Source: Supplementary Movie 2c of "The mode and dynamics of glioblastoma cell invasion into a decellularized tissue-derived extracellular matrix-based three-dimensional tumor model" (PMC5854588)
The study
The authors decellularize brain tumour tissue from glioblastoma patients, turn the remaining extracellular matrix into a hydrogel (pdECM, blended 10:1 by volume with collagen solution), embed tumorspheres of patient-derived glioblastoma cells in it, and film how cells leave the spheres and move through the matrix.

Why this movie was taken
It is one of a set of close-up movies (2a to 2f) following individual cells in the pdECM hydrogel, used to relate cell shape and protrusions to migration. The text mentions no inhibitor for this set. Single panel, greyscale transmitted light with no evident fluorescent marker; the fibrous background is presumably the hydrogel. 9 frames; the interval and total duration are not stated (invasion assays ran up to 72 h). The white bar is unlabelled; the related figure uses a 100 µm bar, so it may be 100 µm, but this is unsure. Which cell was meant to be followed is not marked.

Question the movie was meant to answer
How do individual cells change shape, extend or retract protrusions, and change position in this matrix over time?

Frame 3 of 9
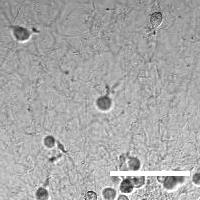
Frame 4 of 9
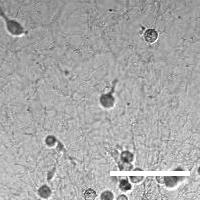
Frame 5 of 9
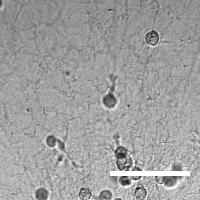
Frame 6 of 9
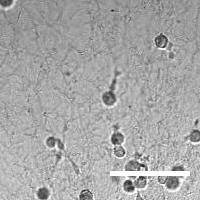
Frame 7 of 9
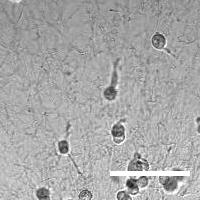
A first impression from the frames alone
A follower's process grows into the site the central cell has just left. Seen: at frame 8 the smaller cell of the pair turns its lobed process away from its companion, and the tip lies near where the central cell sat at frame 1. At frame 9 the tip reaches, to within several micrometres by eye (100 µm bar assumed), the place the central cell's body occupied around frames 3 to 6. The notes raise a loosened track only within the pair, not between the pair and the central cell. Known: invading cells can leave proteolytic or mechanical tracks that later cells reuse. Inference: the central cell may have left a gap, softened fibres or deposited adhesive material. No tunnel is visible, depth is unknown, and one coincidence could be chance or shared fibre alignment.

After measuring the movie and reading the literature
One cell's extension overlaps another's former place
In a lab gel model of brain cancer, one cell's finger-like extension reached, in the flat image, the spot another cell had just left, but this is a single event with unknown depth that chance can explain, and the paper already proposes that leading cells leave tracks for others.

What this movie cannot settle comes first: there is no depth information, no labelled matrix, no inhibitor arm, and one event only. A random-path test across movies 2a-2f was not done.

In this movie a rounded glioblastoma cell in the centre edges upward through the gel, sends a thick process ahead, squeezes its body into it and by the last frame has jumped clear. Below it a pair of cells comes up from the crowd. In frames 8 and 9 its smaller, paler member extends a lobed process up and left, away from its companion.

The first reader's observation holds for this one cell. After correcting for under 3 px of drift, the tip lies within the central cell's frame-1 outline at frame 8, and at frame 9 about 2-7 µm from the body centres of frames 2 to 6 (bar taken as 100 µm). The body radius is about 8 µm. Two pixels of placement error do not undo it. Of 28 process tips marked on five cells, only these two, from the same cell, fall on another cell's earlier place.

The step to "the follower uses the leader's track" is untested. Both cells move away from the same crowd. Rotating the process about its base, 59% of directions within 45 degrees of outward hit the old path, against 15% of all directions; so outward growth alone makes the overlap unsurprising, though without that bias it would be uncommon. The companion's process misses by about 20 px. No strong loss of texture marks the vacated place, but a mild one would be missed. The cells' edges differ in contrast, and the pair's bodies overlap in frames 5 and 7, so heights are probably mixed. A shared fibre is possible, but alignment is weak.

Other movies give mixed support. In 2a a second cell's process lies in part of the leader's swath for two frames and is gone in the next. In 1e cells move in file. In 2b the neighbour advances beside the elongated cell; 2d shows no such event; 1d is too coarse.

The paper already raises the idea: overlapping trajectories "presumably" mark tracks made by leading cells (Fig. 4D). Its Fig. 5A bottom row shows this event, rotated, over 55 minutes, without comment on the follower. Migration along microtracks or left-behind cues is known elsewhere.

My judgement: a real 2D overlap, most likely chance plus shared direction (65%), with track reuse a minority reading (20%). Even if true, it would be one instance of an already proposed behaviour.

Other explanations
1. Reuse of a softened, opened or adhesive path (about 20%; 1 event). FOR: tip 2-7 µm from the f2-f6 centres; the authors infer invasion tracks; files of cells in 1e. AGAINST: strong texture loss not seen (mild loss undetectable), depth unknown, chance level high, the body has not followed when the movie ends; in 2a the process retracts.
2. A shared fibre guides both cells (about 10%). FOR: texture is weakly near-vertical in side regions (about 98-109 degrees, coherence up to 0.22); in 2a a faint line lies behind the leader. AGAINST: between pair and central cell the coherence is 0.03-0.24 with unstable direction; compression blocks could contribute.
3. Attraction to or contact with a trailing remnant (about 5%). FOR: in 2a f14-15 a thin line runs from follower toward leader. AGAINST: no tail resolved behind the central cell in 2c.
4. Drift or splice artefact: rejected for the 2D overlap (drift under 3 px, no repeated frames).

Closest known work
Nearest opened: PMC5854588 (source). Same: cells, gel and the idea of tracks made by leading cells. Differs: trajectory plots, not a process tip in a vacated site. What is left as new: one undescribed 2D instance.
PMC9110550 (passages read): tumour cells invade along laser-cut collagen microtracks; fabricated tracks, HT1080 cells, no leader.
PMC10729874 (passages read): breast cancer cells in moulded collagen microtracks; no leader-made path.
PMC8257581 (abstract opening only): migration guided by memory of self-made changes; not shown there for glioblastoma in 3D gel.
PMC10431708 (abstract opening only): fibroblast-deposited tracks steer cancer cells; different leader.
PMC10980809 (abstract opening only): cells may make routes or use existing microtracks.

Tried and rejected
Direct registration to f1: correlation falls to about 0 by f6-f9 and one tile gave spurious shifts, so stepwise matching was used. Structure tensor: weak coherence, inconclusive. Local texture for a track: none found; sensitive to strong but not mild loss. Tip placebo over 5 cells: 2 of 28, not a fair rate because few of these cells have a leader ahead. Valley tracking of the leader's shaft in 2a: the follower's f15 line runs about 4-7 px above the old shaft near the cell, within the body swath, partly at noise level, so not proof. Not done: random paths over 2a-2f (2e and 2f unopened, movie limit reached).

